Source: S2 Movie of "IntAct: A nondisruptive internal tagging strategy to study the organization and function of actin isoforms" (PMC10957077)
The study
The authors insert small epitope tags inside the actin protein, at the residue pair T229/A230, to follow individual actin isoforms. They use CRISPR/Cas9 to put tags such as ALFA into the β-actin gene of human HT1080 fibrosarcoma cells, and test how tagged actin behaves compared with untagged actin.

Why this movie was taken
It is the untagged control in a set of three films of actin at lamellipodia. The cell is a parental HT1080 cell, with no tag in its actin genes, transfected with Lifeact-GFP, a probe that labels F-actin without distinguishing isoforms. The companion films show ALFA-β-actin cells with Lifeact-GFP or with a GFP-fused ALFA nanobody. Single panel, one channel in greyscale: brighter means more Lifeact-GFP signal. Live Airyscan imaging (Zeiss LSM880, 63× oil objective), one image every 5 s; the printed clock runs from 5 to 375 s. Scale bar 4 µm (presumably the upper bar; the lower one, under the clock, seems to be a progress bar). No drug treatment is mentioned.

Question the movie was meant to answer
In cells with untagged actin, does actin move at the lamellipodia, and if so in which direction and how fast?

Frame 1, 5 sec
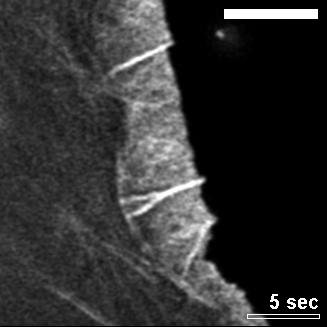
This HT1080 cell holds a thin, actin-filled lamellipodium against cell-free substrate, and Lifeact-GFP reports its F-actin whatever the isoform. In lamellipodia generally, Arp2/3 nucleates branched filaments whose barbed ends grow against the membrane. Polymerisation pushes the edge outward and, through membrane resistance and myosin II pull from behind, drives the network rearward, while cofilin helps disassemble it at the back. The edge advances only when polymerisation outpaces this retrograde flow. With no tag in its actin genes, this cell should give the baseline direction and speed for judging ALFA-β-actin.

At this moment the network forms a fairly even, mottled band roughly 2–3 µm deep, ending abruptly at a dimmer lamella where oblique bundles, probably contractile arcs or stress fibres, run. A thin F-actin rim lines part of that rear boundary. Three brighter bundles cross the band; two slightly overshoot the membrane and one forks toward its base, so they are probably microspikes, parallel filaments gathered from the meshwork by proteins such as fascin. The third leans strongly, ending at a pointed corner beside a notch, where protrusion may be uneven. A single frame cannot show flow; the mottles and bundles are the natural marks for tracking it.

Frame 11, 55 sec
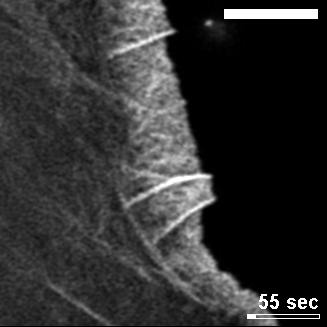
The lamellipodium is treadmilling: actin is added at the membrane while the network flows rearward, so the edge barely moves despite fast turnover. The meshwork moves back at about 2.6–3.2 µm/min (if the upper bar is 4 µm), and the leaning microspike travels with it. Its kink is carried toward the lamella at a similar speed while its tip stays at the membrane and a new, straighter segment lengthens behind it. The older segment vanishes near the rear boundary by 40 s, probably through severing, depolymerisation or unbundling.

The forked microspike loses its fork in the same way. The branch point moves back at about 3 µm/min, so flow alone could carry it; the upper root is gone by 20 s and the lower by about 30 s, with no clear sign that they zipper together. From about 40 s a fainter bundle, leaning the opposite way, meets this spike near its tip, and a new fork opens behind a shared, less tilted stem. The leaning spike's tip slides along the edge toward it, suggesting that polymerising tips can drift laterally. The notch fills, but elsewhere the edge stays within about half a micrometre, so most assembly feeds retrograde flow rather than protrusion.

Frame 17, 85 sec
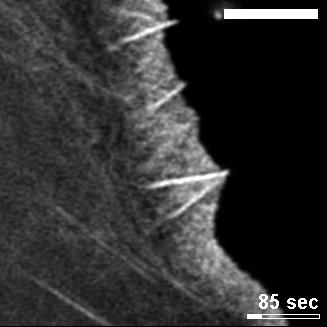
The balance between assembly and flow now tips modestly toward protrusion: the lower half of this edge gains roughly 0.5 µm in 30 s, while the uppermost stretch hardly advances. Retrograde flow continues. The forked microspike's bend and branch point move back at about 2–3 µm/min, matching the earlier estimate, and its old curved root fades near the lamella, leaving a straight bundle. The rear F-actin rim also fades and breaks up, perhaps through disassembly.

The leaning microspike's tip slides about 1 µm along the membrane and joins its straighter neighbour's at a pointed corner by 80 s, while their bases stay apart. Geometry probably explains this: an oblique bundle growing along its axis while carried straight back must shift sideways at its tip, so it catches a less tilted one. Crosslinking may then hold the tips together.

A new microspike appears at the membrane around 65 s and reaches nearly 2 µm, also tilted and drifting the same way. It probably forms by convergence and elongation of lamellipodial filaments.

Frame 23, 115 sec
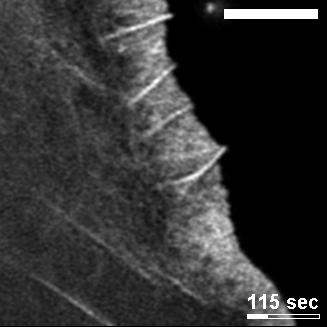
The two joined microspikes become one bundle, mainly because their fused tips now polymerise as a unit. A shared stem lengthens behind the membrane while the junction is carried rearward at about 2.5 µm/min, matching the earlier flow estimate, so flow alone could explain its movement without active zippering. The lower root shortens from its lamella-side end and is essentially gone by 110 s, probably by disassembly at the rear, leaving a single bent bundle. Its older part keeps the original orientation, while the newer stem takes the tilt of the leaning spike and its tip slides about 1 µm along the edge.

The tilted spike formed at 65 s lengthens to about 2.5 µm, its base reaching the lamella as its tip drifts the same way. Another emerges beside it from about 90 s.

Protrusion stays local: the concave edge below the merged spike advances by up to 0.8 µm, backed by brighter, presumably denser F-actin, while the upper edge stays nearly still.

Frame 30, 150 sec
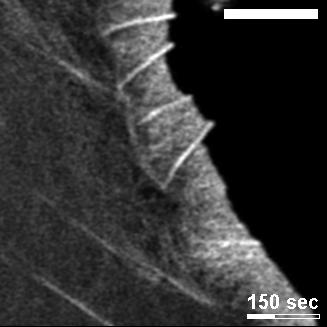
Retrograde flow finishes clearing the merged microspike's older half while growth at its tip replaces it. The bend is carried back to the lamella, the curved tail behind it disappears by about 135 s, probably by disassembly, and a nearly straight bundle remains. Its tip slides another 1.2 µm along the membrane, taking the pointed corner with it, as expected for a tilted bundle growing against rearward flow.

From about 125–135 s, F-actin condenses near the lower edge into a new microspike, over 2 µm long by 150 s. A bright spot in it moves back at about 3 µm/min while the membrane there advances by up to 0.8 µm, so assembly feeds flow and protrusion together.

The rear F-actin rim re-forms from about 140 s, linking microspike bases. Lamellipodial remnants probably compact into an arc here, perhaps with myosin II. Behind it the lamella also moves, but slowly: the oblique bundle that reaches the upper boundary creeps rearward at about 0.5–0.8 µm/min, while the deepest bundles stay almost still. Two-speed flow of this kind, fast in the lamellipodium and slow in the lamella, is known from fibroblasts and melanoma cells (PMC2535565).

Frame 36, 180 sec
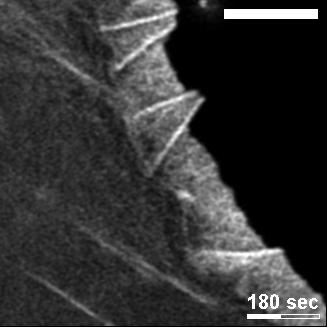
Microspikes now sort into pairs as tilted bundles treadmill. The large spike's tip slides another 1.2 µm along the membrane, closing its gap to the next tip from about 1.5 to 0.4 µm; the two uppermost tips converge similarly while their bases stay apart. The pointed corner travels with the large spike, and the membrane it leaves drops back, suggesting that this bundle locally holds the edge forward.

The youngest spike tests the geometric explanation. It leans the other way relative to the edge, and its tip drifts the other way, by almost 1 µm, while lengthening to about 3.5 µm and advancing with the membrane by roughly 0.5 µm. Tilt therefore appears to set drift direction, without requiring lateral transport.

At the lamella boundary, F-actin condenses into a bright spot by 165 s that then stays nearly still, with a thin rim forming beside it by 175 s. Fast flow evidently stalls here, probably as surviving filaments compact with myosin II or engage adhesions.

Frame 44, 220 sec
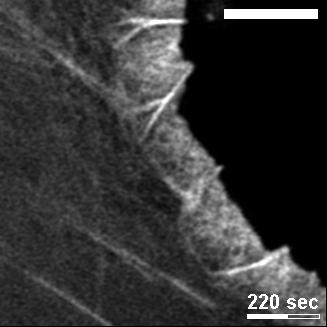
Both microspike pairs now fuse into single polymerising tips, repeating the earlier merger. The tips meet by about 185–195 s; shared stems then grow to roughly 2 µm while their roots stay splayed. The large pair's junction moves rearward at about 2.6 µm/min, so retrograde flow again suffices to explain the Y shape, with crosslinkers such as fascin probably holding the stem together. The large stem keeps the steeper root's tilt, but the upper stem lies closer to its shallower root, so the leaning bundle does not always dominate.

The youngest spike swings into the opposite tilt as its base shifts along the lamella, and its tip drift stalls, further linking tilt to drift.

Protrusion shifts to the upper concave edge, which gains about 0.7 µm with brighter F-actin behind it, while membrane left by the large spike falls back about 1 µm. A small microspike emerges midway from about 205 s. The bright boundary spot disperses by 195 s, so that stall was transient, before the rear rim brightens again.

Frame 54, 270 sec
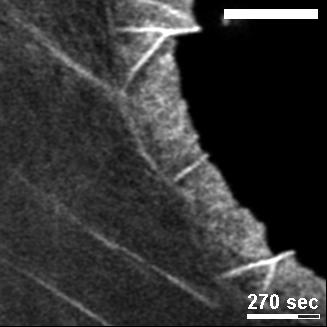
The lamellipodium repeats its cycle on a larger scale: bundles formed by earlier mergers now fuse with each other. Flow first removes the history of those mergers. Both Y junctions reach the lamella, and the surplus roots vanish by about 235–245 s, probably by disassembly. The tilted large spike then slides roughly 1.5 µm along the membrane and captures the upper spike's tip by 255 s. Their shared stem grows to about 1.4 µm by 270 s, while the junction moves rearward at roughly 2–3 µm/min, consistent with the established flow. Another bundle, leaning the opposite way, nears the same corner.

The lower spike gains a neighbour that leans the opposite way and drifts toward it, again as tilt would predict. Their tips are still apart at 245 s, meet at about 250 s, and a shared stem follows. The midway microspike lengthens to nearly 2 µm, spanning the lamellipodium.

The rear rim becomes a thin continuous arc, meeting the large spike's base beside an oblique lamella bundle. Surviving filaments may be joining contractile actin here, though actual transfer is not resolved. Membrane vacated by the large spike again falls back, about 0.6 µm.

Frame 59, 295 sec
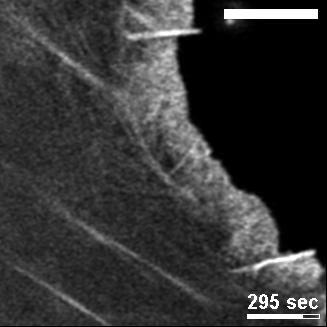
Beside the lower spike the lamellipodium protrudes mainly because retrograde flow slows. The edge bulges forward about 0.6 µm, at nearly 1.5 µm/min, while the meshwork behind it flows back at only about 1.3–1.8 µm/min, down from nearly 3 µm/min before the advance began. Flow and edge speed still add up to about 3 µm/min, so assembly has hardly changed; more of it now pushes the membrane. The rear boundary advances too, leaving a dimmer lamella. New adhesions gripping the network could do both: in other cells, nascent adhesions slow the flow and the boundary moves out to them (PMC2535565). Adhesions are not labelled here.

Merged microspikes again outlive their roots because growth continues at the shared tip. At the lower spike, the branch point moves back about 0.8–1.0 µm while the tip advances about 0.8 µm, lengthening the stem from roughly 1.0 to 2.7 µm, or about 4 µm/min of tip assembly.

The upper stem reaches about 3 µm while its tip barely advances. Its junction recedes at nearly 4 µm/min, matching the adjacent meshwork, so locally faster flow explains it without zippering. The opposite-leaning bundle joins the shared tip at about 275 s as a third root and is carried inward, fading. Both earlier roots vanish, and the tip stops sliding now that the bundle lies nearly perpendicular to the edge. The midway spike fades.

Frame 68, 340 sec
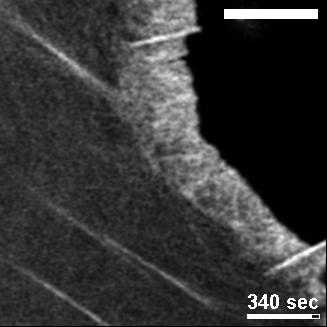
Protrusion now spreads along the front and evens it out. Membrane flanking the earlier bulge advances about 0.6–1.3 µm, most beside the lower microspike, while the bulge's crest stalls as the meshwork behind it returns to about 2–2.8 µm/min of rearward flow, leaving a straighter edge. Below the upper spike, the edge gains about 0.4 µm although flow stays fast, near 3.4 µm/min, so assembly there is high, about 4 µm/min in all. F-actin becomes brighter and radially striped, and two short tips emerge there by 340 s, probably new filament convergence.

The lower spike loses its kinked root by about 305–310 s and straightens, then tilts as its base shifts over 1 µm outward, so rear disassembly keeps pace with the advancing front. The upper spike stays about 3 µm long with a nearly fixed tip while the surrounding meshwork keeps flowing, so tip growth and rear loss probably balance.

F-actin condenses at the lower rear boundary by 310–315 s, stays nearly still, then dims, repeating the earlier transient stall. The continuous rear arc largely breaks up nearer the upper spike, while the lamella bundles persist, indicating slower turnover. A faint midway microspike crosses the band briefly and is already fading.

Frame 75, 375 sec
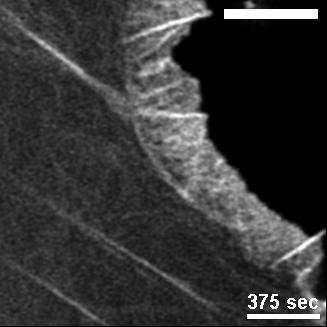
Assembly fails locally along this front, so retrograde flow wins in one place while bundles grow beside it. Below the upper spike, the membrane falls back about 0.6 µm in 35 s, while the meshwork there still flows rearward at about 2.6 µm/min, no faster than before. Assembly has therefore dropped from roughly 4 to under 2 µm/min, which makes weakened polymerisation a likelier cause than stronger contraction. F-actin behind the notch gathers into short, coarse bundles, one leaning toward the upper spike, which lengthens to nearly 4 µm as its tip advances and slides.

A new microspike, faint at 350–355 s, grows to about 3 µm. From 365 to 375 s, its inner end recedes at roughly 3 µm/min while its tip gains slightly, implying nearly 4 µm/min of tip assembly if the base is not growing independently.

A continuous rear arc re-forms by 365 s and meets this spike's base beside the frayed end of a lamella bundle, suggesting flow-fed contractile assembly. Thus, untagged actin in this lamellipodium flows rearward, mostly at 2.5–3.5 µm/min in its outer part and nearer 2 µm/min along the lower front by the end, giving the baseline for the tagged cells.

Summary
The lamellipodium works as a treadmill: actin assembles at the membrane, the network flows rearward, and F-actin is lost or compacted at the lamella boundary. By 55 s, the leaning microspike's kink had been carried back while its tip stayed at the membrane and new length formed behind it. Tilted spikes slid along the edge and merged: a faint bundle with the forked spike from about 40 s, one pair by 80–115 s, two pairs by 185–220 s, then the merged bundles with each other by 255–270 s. Shared stems grew while older roots vanished at the rear. Protrusion was local and changeable. The lower front advanced by roughly 2–3 µm overall, mostly with faster assembly at 55–150 s but by slowing its flow at 270–295 s, when it bulged; the edge below the upper spike fell back by 375 s as assembly there dropped. The rear F-actin arc formed and dispersed repeatedly (continuous at 270 s and 365–375 s). The upper lamella bundles crept rearward at about 0.5–0.8 µm/min, while the deepest ones stayed almost still. Arp2/3, cofilin, fascin, adhesions and myosin II probably drive these steps, but none was imaged.

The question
Yes: F-actin in this untagged cell moves rearward from the membrane toward the lamella. Meshwork texture followed from frame to frame moves mostly at 2.5–3.5 µm/min in the outer 1.5 µm, slows to about 1–2 µm/min near the rear boundary, and gives way to slow lamella flow. Speed varies along the edge: near 3.7 µm/min beside the upper spike at 270–295 s, but 1.3–1.8 µm/min in the lower bulge at that time. Microspike kinks, branch points and bright spots agree with this. The direction is clear; the speed uses an inferred 4 µm scale, one cell and a probe that might itself alter dynamics. In the companion films, the meshwork also moves rearward: about 1.4–1.7 µm/min at first in the ALFA-β-actin cell with Lifeact-GFP, and about 3 µm/min in the one with the ALFA nanobody. With one cell each, that spread cannot be put down to the tag.

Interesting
1. Tilt seems to set the direction of microspike drift, and drift leads to merging, so thick bundles can form without active lateral transport. Earlier work on fibroblasts and growth cones describes drift as flow times the tangent of tilt (PMC7296148). Here, geometry and measured flow predict the drift's direction and roughly its size: about 1.0 against 1.2 µm observed at 150–180 s, 1.2 against 0.8 for the spike leaning the other way, and almost none for the upright bundle after 295 s. Fairly confident. Test: deplete fascin to see whether merged tips separate.

2. The lower bulge (270–295 s) advances while flow falls by about half and the sum of flow and protrusion hardly changes, as if a clutch engaged rather than assembly rising. Moderately confident in the speeds; the cause is a guess. Test: image paxillin or talin with actin and see whether new adhesions precede the slowing.

3. The rear arc forms repeatedly, and the upper lamella bundle meeting it brightens steadily from about 105 to 345 s while sliding rearward. Lamellipodial filaments may feed contractile bundles; in melanoma cells, merged lateral filopodia gained myosin II and became arcs (PMC2910478). The brightening and movement are clear, but transfer is unproven, and bundling of local filaments could explain it. Test: photoactivate actin at the edge, image myosin II, and add blebbistatin.

